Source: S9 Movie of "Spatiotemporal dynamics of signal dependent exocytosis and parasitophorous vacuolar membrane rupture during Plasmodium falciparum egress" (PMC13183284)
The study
The authors film live Plasmodium falciparum schizonts inside human red blood cells to follow exonemes, secretory vesicles that carry egress proteases. The protease plasmepsin X (PMX) is tagged with SEP, a pH-sensitive GFP that is quenched below about pH 6 and fluorescent at neutral pH. The line also carries EXP2-mRuby3, a marker of the parasitophorous vacuole membrane; no separate mRuby3 panel is apparent here.

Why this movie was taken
It is the drug-treated member of a pair with S8 Movie (no drug). Schizonts at 40 h post-invasion were incubated with 25 nM ML10, an inhibitor of protein kinase G (PKG), and imaged on a DeltaVision II at 37 °C every 5 s for 15 min. Left column: transmitted light; right column: SEP fluorescence, shown in grey. The two rows appear to be two separate examples, though the caption does not say so. Clock in min and s; the bar above it appears to be a progress bar. Lower scale bar 5 µm.

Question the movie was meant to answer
With PKG inhibited, is there PMX-SEP signal in schizonts at this stage, where is it, and does it change over time?

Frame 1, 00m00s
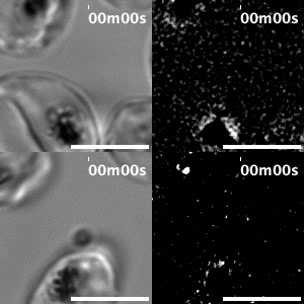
Each of these infected red cells holds a *Plasmodium falciparum* schizont inside a parasitophorous vacuole, around compact hemozoin, the crystalline waste of haemoglobin digestion; separate daughter merozoites can't yet be made out. From other work, PMX activates the protease SUB1 inside exonemes and works at pH 5.5 but not 7.5 (PMC9352755); PKG is then needed to discharge SUB1 into the vacuole before vacuole and red cell rupture (PMC3649973). PMX-SEP should therefore glow in neutral compartments, dim as exonemes acidify, and brighten again on discharge. In untreated late schizonts of this study (S3 Movie), discharge shows as dozens of puncta scattered over the whole schizont. ML10 blocks PKG, so any signal here should show where PMX sits at neutral pH without PKG-driven release.

At the start, both host cells are intact. A roughly 1 µm round body, a free merozoite or debris, lies just outside the lower one. In the upper schizont, weak, patchy PMX-SEP borders a dark gap over the hemozoin, which probably absorbs or excludes the signal. The lower schizont has only a few puncta near its hemozoin, and a brighter focus lies at a neighbouring cell. Similar specks outside the cells mean that faint single puncta can't be trusted. The clustered signal could be PMX in the neutral early secretory pathway, in exonemes not yet acidified, or already in the vacuole; autofluorescence is also possible. One frame can't separate these.

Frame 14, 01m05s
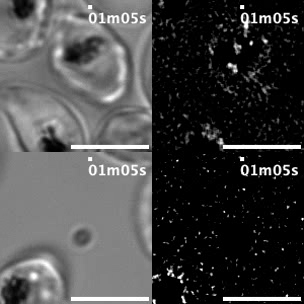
None of the parasites show signs of egress over this minute. Host cells stay intact and no dense scatter of PMX-SEP puncta builds up across a schizont, which fits the PKG block but is too short a time to prove it. In the lower schizont, puncta stay grouped around the hemozoin as the whole cell drifts, so this signal belongs to the cell. They seem to strengthen early on, but specks outside the cell rise too, so this is probably display scaling or noise rather than PMX reaching neutral pH.

In the upper field, the original parasite keeps a dim patch beside its hemozoin while small granules there shift. A second hemozoin-bearing cell settles into focus, bringing discrete PMX-SEP foci near its pigment; they come into view with the cell, so they aren't evidence of new exocytosis.

The round body beside the lower cell stays put as that cell drifts away, so it isn't part of it; it could be a merozoite or debris, probably stuck to the substrate.

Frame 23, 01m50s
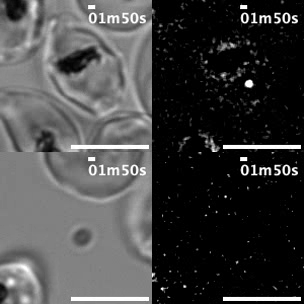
From 01m25s the second upper parasite holds PMX-SEP at two compact sites nearly 2 µm apart, the first puncta that can be trusted alone. The outer one, a round focus about 0.5 µm across in the cell body and about 2 µm from the hemozoin, keeps its place through 01m50s, well above the specks outside cells. The inner one, just over 1 µm from the hemozoin, rivals it at 01m25s and 01m40s and is weak by 01m50s. PMX is probably concentrated in neutral compartments, such as secretory organelles or unacidified vesicles, that moved into the focal plane while the cell was refocusing. Local release or a rise in vesicle pH is also possible, but discharge in untreated late schizonts (S3 Movie) lights dozens of puncta across the parasite, not two. A faint mesh of signal surrounds the hemozoin.

The host cell stays intact, so there is no egress. The lower schizont drifts mostly out of view, taking its puncta with it. The round body left behind stays put without detectable PMX-SEP, so its identity remains open.

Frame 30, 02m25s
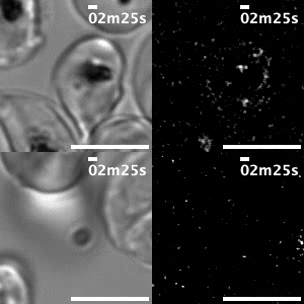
The outer PMX-SEP compartment in the second upper parasite stays compact until about 02m15s, roughly 50 s after it appeared, then is gone from the next exposure. Its loss comes as the host cell turns: the long hemozoin becomes foreshortened and blurred, and the cell becomes a teardrop with its tip caught between neighbours. The compartment therefore probably left the focal plane. Re-acidification, bleaching or dispersal are also possible, but no wider PMX-SEP rise follows, which argues against bulk discharge.

What remains is weak signal around the hemozoin and along one side of the parasite, with a few small foci that vary between exposures. The dark gap moves with the hemozoin, supporting absorption or exclusion by the crystal.

The teardrop looks like passive deformation of a flexible, probably adherent red cell, since its outline stays continuous and no merozoites emerge. The adjacent parasite keeps its patch beside the hemozoin. In the lower field, the round body still lacks detectable PMX-SEP.

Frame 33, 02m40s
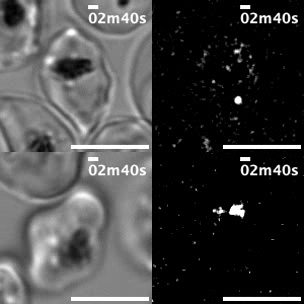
The bright outer PMX-SEP compartment in the second upper parasite returns as its host cell turns again and the long hemozoin sharpens. A compact spot at 02m35s becomes a round, roughly 0.5 µm focus by 02m40s, again in the cell body away from the pigment. This supports my earlier reading that it had left the focal plane, though a second compartment or a renewed pH rise remains possible. The rest of the parasite stays dim, so PMX shows no wider discharge.

In the lower field, another hemozoin-bearing cell settles over the round body and hides it. The schizont that drifted away is still partly in view beside it, so this is a different parasite. A roughly 1 µm PMX-SEP patch with a smaller cluster beside it appears at 02m40s, in the cell's bulging end away from the hemozoin. Because it appears just as the cell sharpens, focusing probably reveals PMX already held at neutral pH. Sudden local exocytosis can't be excluded. The host outline looks lobed but continuous, and no merozoites emerge, so nothing indicates egress.

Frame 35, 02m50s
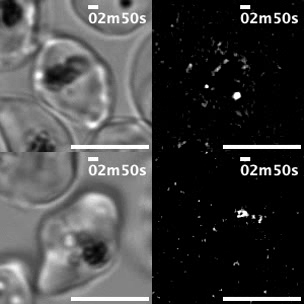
The PMX-SEP compartment in the second upper parasite holds its size for the whole 10 s, moving only about 0.3 µm while the hemozoin tilts and the host cell swings from teardrop to oval. PMX therefore probably remains in one stable, neutral compartment, with no visible spread into the vacuole. A smaller focus beside the hemozoin at 02m50s appears in one exposure only, so it could be turning into view.

In the lower parasite, the PMX-SEP patch shrinks within 5 s and breaks into an irregular cluster, and its satellite puncta now lie on the opposite side. PMX is probably held in several small compartments seen from a new angle as the cell turns, though dispersal or re-acidification could also dim them. No diffuse vacuolar signal follows. The patch was brightest while the hemozoin was blurred and weakens as it sharpens, so it probably lies at a different depth; my earlier link between its appearance and cell sharpening was too simple. Both host cells stay intact.

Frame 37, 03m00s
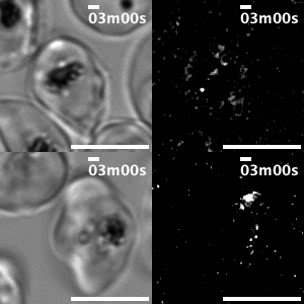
The outer PMX-SEP compartment in the second upper parasite fades over two exposures: smaller and dimmer at 02m55s, then replaced by a faint mesh about 1 µm wide in the same place. The hemozoin changes shape and focus as the host cell turns back to a teardrop, so the compartment probably left the focal plane again, with the mesh as its blurred remnant. Local release is possible, but no wider scatter of puncta follows. The small focus near the hemozoin, which I treated as a single-exposure signal, returns at 03m00s and is probably the inner compartment seen in the second minute.

In the lower parasite, the PMX-SEP cluster brightens again as the cell rolls upright, forming a broad patch and then an irregular one with a curved fringe. This recovery weakens my suggestion of dispersal and favours a lumpy group of neutral compartments seen from changing angles. By 03m00s, a row of puncta lies along the hemozoin's edge, probably brought into focus by the same turn. A round body about 1 µm across now shows beside the pigment, within about 0.6 µm of where the loose one lay, so it may be that body against or beneath the cell. Both host cells stay intact, with no sign of egress.

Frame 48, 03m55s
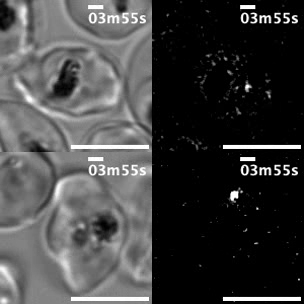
PMX-SEP keeps returning as compact foci in both parasites, with no scatter of new puncta that would mark discharge. In the second upper parasite, the bright outer focus is back by 03m10s, dips at 03m15s and lasts through 03m30s. It is missing at 03m35s, fully bright again at 03m40s, then a faint mesh until 03m50s, with partial recovery at 03m55s. The host cell is turning from teardrop to angular oval, so one neutral compartment moving in depth remains likely. Yet the focus is bright, lost and bright again while the hemozoin stays blurred, so hemozoin sharpness is a poor guide to its depth, and pH change is not excluded. Faint puncta ring the hemozoin at 03m55s, probably PMX in the surrounding parasite cytoplasm.

In the lower parasite, the cluster fragments and compacts repeatedly, ending about 0.6 µm wide, while the cell turns slowly by some 20° after 03m10s. So slow a turn doesn't readily explain changes within 5 s, so small focal shifts or moving compartments probably contribute. The puncta near its hemozoin flicker and thin out. Both host cells remain intact.

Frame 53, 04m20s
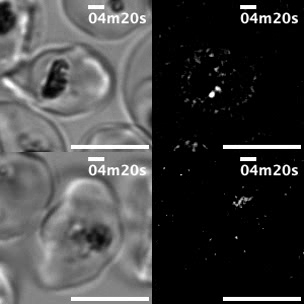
PMX-SEP stays in compact compartments in both parasites, and the second upper parasite shows both of its sites by turns. Its outer focus fades at 04m00s, is bright at 04m05s, then loosens into a weak mesh. At 04m20s, two touching foci, each about 0.4 µm, appear much closer to the hemozoin and over 1 µm from the weak signal of 5 s earlier. Allowing for the pigment's turn of roughly 55° since the second minute, they lie where the inner focus sat then, so they are probably the same compartment or its neighbour, though rapid movement or a local pH rise is possible. Neighbouring cells change focus at that same exposure, so I gave host-cell turning too much credit: a shared focal shift contributes.

Faint puncta now outline the whole parasite, not just its hemozoin, but they are fewer than two minutes ago. They may lie in peripheral cytoplasm or the vacuole, so a little vacuolar PMX can't be excluded.

In the lower parasite, the cluster widens to about 1 µm, stays bright through 04m15s, then becomes a dim, stretched mesh as the cell blurs and finishes a turn of about 20°. No wider rise follows and no merozoites emerge.

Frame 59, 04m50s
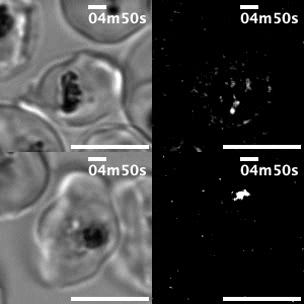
The second upper parasite holds PMX-SEP in at least two separate neutral compartments. The pair of foci beside the hemozoin persists to 04m30s, then dims as the outer focus returns farther out in the cell body, bright by 04m40s. At 04m45s both sites are lit, about 2 µm apart, the same spacing as at 01m25s, so one fast-moving compartment doesn't explain them. By 04m50s the outer one is a weak mesh and the inner pair is bright again. This alternation probably reflects different depths as the cell shifts, though pH changes aren't excluded. The faint peripheral puncta do not strengthen, so there is no sign of spreading discharge.

The teardrop's tip stays drawn out along a neighbouring cell while the opposite end blunts and reshapes, as expected for passive deformation of an adherent red cell.

In the lower parasite, the cluster compacts, stretches into a row, then reforms as a bright patch about 1 µm wide, while the cell barely turns. PMX therefore probably stays in the same group of compartments, shifting slightly in depth. Both host cells stay intact.

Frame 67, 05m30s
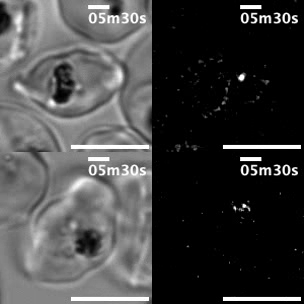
The second upper parasite again lights its two PMX-SEP sites at different times. Both are lit at 05m05s, then the inner pair fades over about 20 s while the outer focus becomes brighter and more compact, dominating by 05m25s. The outer focus shifts along with the hemozoin, so this compartment probably holds its place in the parasite while a slow tilt or focal shift favours its depth; opposite pH changes at two sites are possible but less simple. At 05m30s, faint puncta trace the hemozoin's edge, perhaps including the inner pair's remnant, but no scatter of bright puncta follows.

Its host cell becomes lemon-shaped. The drawn-out tip drops from view at 05m25s and is back by 05m30s, so orientation or focus rather than true retraction probably hides it.

In the lower parasite, the cluster compacts and fragments repeatedly, even while the hemozoin's separate crystals stay sharp, and ends as a dim, broken row. Its PMX stays local, and both host cells remain intact.

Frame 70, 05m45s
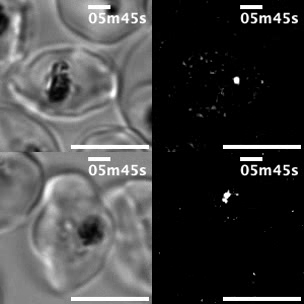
Both parasites keep PMX-SEP in compact neutral compartments that move with the parasite, with no wider discharge. The lower host cell turns by roughly 35°, about half of it between 05m35s and 05m40s, and its cluster swings over 1 µm with the bulging end while staying about 2.4 µm from the hemozoin. The compartments and pigment thus turn almost as one body, so the cluster probably has a fixed place in the parasite. It starts gathering from a broken row into a brighter band at 05m35s, early in the turn, and ends as a two-lobed patch. Turning alone can't explain that; a small depth shift probably contributes, though local fusion or a pH rise is possible.

In the second upper parasite, the outer focus stays bright at a fairly steady distance from the hemozoin, and the inner pair stays out of view. Faint puncta trace the parasite's periphery without strengthening. Its host cell flattens against a neighbour but stays intact.

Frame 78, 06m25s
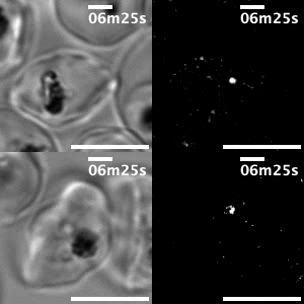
PMX stays in the same neutral compartments in both parasites, with no wider discharge. In the second upper parasite, the outer focus is bright until 06m05s, then at 06m10s weakens to an irregular spot while a modest focus shows at the hemozoin's edge, probably part of the inner group. By 06m20s the outer focus is compact again in almost the same place. A brief depth shift explains this more simply than loss and remaking of the compartment, though a transient pH change can't be excluded. By 06m25s the hemozoin has slid about 0.7 µm since 05m45s while the focus barely moved, so I overstated their fixed spacing: they are only loosely coupled, or tilt alters the projection.

In the lower parasite, the cell turns back roughly 20°, spread evenly over the last 15 s. The cluster follows the bulging end, loosening into fragments by 06m20s and ending as a smaller spot with a curved fringe, as expected for a fixed group of compartments seen from changing angles. Both host cells stay intact.

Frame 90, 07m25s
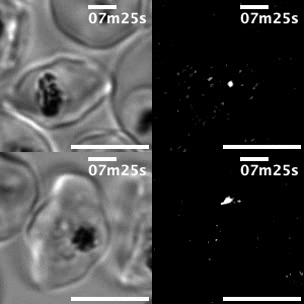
PMX stays in compact neutral compartments in both parasites, and each signal now vanishes and returns near its former place, which argues against permanent discharge or bleaching as the cause of these short losses. In the second upper parasite, the outer focus is bright at 06m35s, missing at 06m40s and 06m45s, weakly back at 06m50s and missing at 06m55s. It is compact again from 07m00s, slightly smaller, as the hemozoin resolves into separate crystals and the red cell's rim changes contrast along with a neighbour's edge. A focal shift probably restored it, though a reversible pH change remains possible. Faint puncta scatter across the parasite and are thinning, not building up.

In the lower parasite, the cluster stretches, compacts and fragments, then nearly disappears at 07m15s. By 07m25s it is a bright, elongated patch about 0.9 µm long, still in the bulging end and about 2.4 µm from the hemozoin. Such rapid recovery favours compartments moving through the focal plane over new assembly. Beneath the flicker, though, its total signal has dropped to about a third of its level just after 02m45s while the background stays low, so slow acidification or bleaching probably adds to the focal changes. Both host cells stay intact.

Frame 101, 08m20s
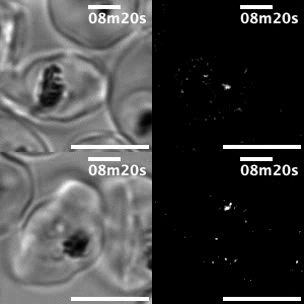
PMX-SEP stays in neutral compartments attached to each parasite body, with no wider discharge. In the second upper parasite, the outer focus is lost at 07m40s but compact again from 07m45s to 08m05s. By 07m45s the parasite has turned roughly 40° since 07m25s; the focus swings over 1 µm the same way, staying about 1.7 to 2.1 µm from the hemozoin. I therefore made too much of loose coupling at 06m25s: tilt probably altered the projected spacing. By 08m10s the focus fades to faint specks, with a weak spot at the pigment's edge, then returns at 08m20s dim and irregular. A depth shift fits as the red cell's tip blunts again, though a pH change is possible.

In the lower parasite, the cluster fragments and regroups into a smaller two-lobed spot, still about 2.4 µm from the hemozoin despite the host cell's change of outline. A few puncta recur across the pigment from it, possibly other PMX compartments, but faint and intermittent. Both host cells stay intact.

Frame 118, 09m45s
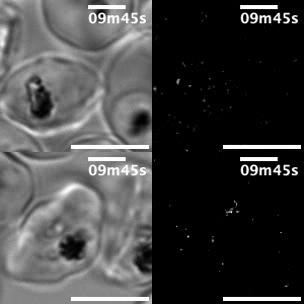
Both parasites still keep PMX in local neutral compartments well past nine minutes, with no scatter of new puncta or egress. In the second upper parasite, the outer focus is compact by 08m25s and then blinks: bright at 08m50s, faint at 08m55s, bright at 09m05s and 09m10s, missing at 09m20s, back at 09m35s and missing at 09m45s. By then the host cell has slid about 1 µm and rounded to a smoother oval with altered rim contrast. Repeated loss and return within 5 to 20 s suits one compartment crossing the focal plane better than repeated acidification, though pH change is not excluded. A small focus at the pigment's far edge could be another compartment, but it comes and goes.

In the lower parasite, the cluster fragments and gathers repeatedly, is a bright patch at 09m30s, then opens into a dim, branched group, still about 2.4 µm from the hemozoin. The cell tilts by nearly 20° at 08m35s and then turns only slowly, so small depth shifts or compartment movements are likelier than rotation for the later changes. The tilt exposes a roughly 1 µm round body at the pigment's edge, without clear PMX-SEP. The puncta I noted across the pigment have not kept their pattern, weakening my suggestion that they were PMX compartments.

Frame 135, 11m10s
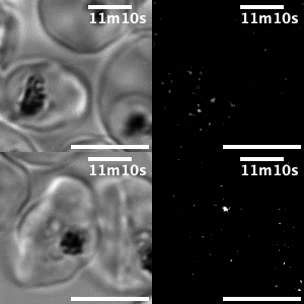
Both parasites still hold PMX in local neutral compartments past eleven minutes, without a scatter of new puncta or merozoite release. In the second upper parasite, the outer focus is back by 09m55s but keeps blinking: missing at 10m10s and 10m20s, round and bright at 10m15s and from 10m25s to 10m40s, and again from 10m50s to 11m00s. Its loss at 09m45s was therefore not lasting discharge or bleaching. By 11m10s it is dim, still about 1.7 µm from the hemozoin, while a second focus sits nearer the pigment's edge, probably the inner group. The host cell's tip blunts, sharpens and blunts again while the outer focus comes and goes, so tip shape is a weaker clue to focal depth than I implied at 08m20s. The cell ends rounder and pulled away from its neighbour, but intact.

The lower cell rocks upright, back and upright again. Its cluster is fragmented at the first upright pose but one compact, bright spot at the second, so orientation alone doesn't set its appearance; depth shifts or compartments regrouping probably contribute. Its total signal is now only about a fifth of what it was just after 02m45s.

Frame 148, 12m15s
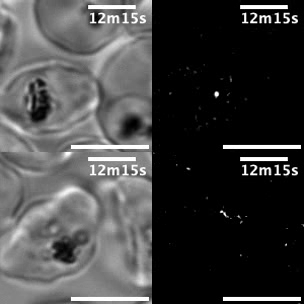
PMX stays in local neutral compartments past twelve minutes, without a scatter of new puncta or merozoite release. In the second upper parasite, both foci are nearly lost at 11m20s. The outer one returns by 11m35s, flickers, fades at 12m05s although the hemozoin crystals are sharp, and is round and bright at 12m15s, still about 1.7 µm from the pigment. Loss and return at the same place favour one compartment crossing the focal plane, though reversible pH change remains possible. The host cell tapers again and regains contact with its neighbour, intact.

The lower cell turns back nearly 20° between 11m20s and 11m25s. Its cluster fragments and dims, gathers into a bright band at 12m05s, then opens into a chain of puncta roughly 1.5 µm long, supporting several compartments rather than one. The turn uncovers the roughly 1 µm round body again as the pigment slides off it. The body has held nearly the same spot since 08m35s, within about 0.6 µm of where the loose one first lay, and shows no clear PMX-SEP. It is therefore more likely that body beneath the cell than a forming merozoite, though a vacuole is not excluded.

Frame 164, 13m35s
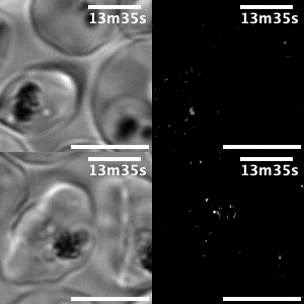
Both parasites still keep PMX in local neutral compartments beyond thirteen minutes, without a scatter of new puncta or merozoite release. In the second upper parasite, the outer focus nearly vanishes at 12m55s, is bright at 13m10s, lost at 13m15s and bright again at 13m20s, about 1.8 µm from the pigment. By 13m35s a dimmer, curved focus lies only about 1 µm away, on another side. The hemozoin moves far less, so this is probably one of the inner compartments, although a tilt could have moved and blurred the outer one. Even at its brightest, the outer focus is weaker than in the first minutes.

Its host cell peels away from its neighbour between 13m10s and 13m20s, then becomes rounder, with a stronger rim. From other work, the vacuole rounds up before egress (PMC11731718), but vacuole shape can't be followed here, and the similar host-cell rounding at 11m10s reversed, so adhesion loss or tilt is likelier.

In the lower parasite, the PMX chain gathers, scatters, dims and regathers by 13m20s, then opens into separate puncta while the cell turns no more than about 10°, again favouring several compartments. The round body by its hemozoin keeps its place and blurs, its identity unresolved.

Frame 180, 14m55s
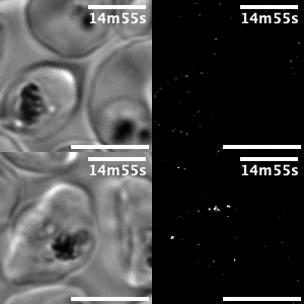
Both parasites reach almost fifteen minutes without a scatter of PMX puncta spreading across them or merozoites emerging, so exonemes show no sign of bulk discharge. This says little about ML10 itself, because untreated schizonts of the same age (S8 Movie) also show compact foci that fade over 15 min without egress. In the second upper parasite, the curved focus near the pigment fades by 13m50s. Only small, dim foci reappear near the pigment, most clearly at 14m05s, 14m25s and 14m45s, and by 14m55s just faint puncta remain, many along the parasite's edge. A granule beside the hemozoin also vanishes and returns, so depth shifts contribute. Yet neither site regains its earlier brightness here, even with sharp pigment, so bleaching, acidification or slow dispersal are less easily dismissed than after earlier losses. The host cell ends rounder but intact.

In the lower parasite, PMX foci dim, then regain some brightness by 14m15s and gather into a row about 1.3 µm long at 14m40s and 14m55s, still about 2.4 µm from the hemozoin, while the cell barely turns. Their total signal is only about a sixth of its level just after 02m45s. Beneath the local fluctuation, neutral PMX signal is therefore being lost, as expected if its compartments acidify or the reporter bleaches; its organelle remains unidentified.

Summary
In late schizonts, exonemes store PMX. From other work, PMX is active at pH 5.5 but not 7.5 and processes SUB1 inside exonemes (PMC9352755); PKG is then needed for SUB1 discharge into the vacuole (PMC3649973). SEP shines only where PMX is at near-neutral pH, so acidifying exonemes should dim. ML10 should block discharge.

Over 14m55s, no parasite showed the dozens of PMX-SEP puncta that mark discharge in untreated late schizonts (S3 Movie), and none released merozoites. The original upper and lower schizonts showed weak signal beside hemozoin. From 01m25s, a second upper parasite showed two compact sites nearly 2 µm apart. The outer focus repeatedly vanished and returned within 5 to 20 s near the same place until 13m20s; both sites had faded to faint puncta by 14m55s. From 02m40s, a different lower parasite kept a changing cluster in its bulging end, about 2.4 µm from the hemozoin; its total signal fell to about a sixth. PMX probably occupied a few neutral compartments crossing the focal plane, on top of a slow loss of signal. The host cells changed shape but stayed intact.

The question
Partly answered. PMX-SEP signal is present with ML10 as compact foci and clusters in the parasite body, plus faint puncta around hemozoin and the periphery that thin out. It flickers within seconds and declines overall, with no sustained rise. The lower decline continues after the background has levelled off at about 5 min, so it isn't only display scaling. Untreated schizonts of the same age (S8 Movie, whose caption speaks of acidification) show compact foci that also fade. Acidification that doesn't need PKG would explain both; bleaching would too.

The upper focus's blinking goes with changes in the parasite's transmitted-light appearance, which favours depth or tilt as its cause, without excluding pH change. Bulk discharge is not seen, but untreated schizonts of this age don't show it either, so no effect of ML10 can be read from this movie. Small release into vacuolar pockets is not excluded, and without an EXP2 panel, vacuole and cytoplasm cannot be told apart.

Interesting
1. The upper outer focus recurs about 1.7 to 2 µm from the hemozoin. It could be Golgi-associated PMX, an exoneme cluster not yet acidified, or PMX trapped in a vacuolar pocket. Confidence in one recurring site is moderate to high; in its identity, low. Fast z-stacks with Golgi, exoneme and EXP2 markers, plus pH clamping, would test this.

2. The lower cluster opens into a chain of puncta at 12m15s and a row at 14m40s, yet swings with the parasite at 05m40s. Several compartments may be held at a fixed site. Confidence is moderate that there are several, low that they belong to forming merozoites, which can't be made out here. Nuclear and inner-membrane markers with super-resolution imaging could show this.

3. The slow fading could be exonemes acidifying or SEP bleaching; confidence in either is low. A pH-insensitive tag on PMX, or neutralising the compartments at the end, would separate them: acidified SEP would light up again, bleached SEP would not.

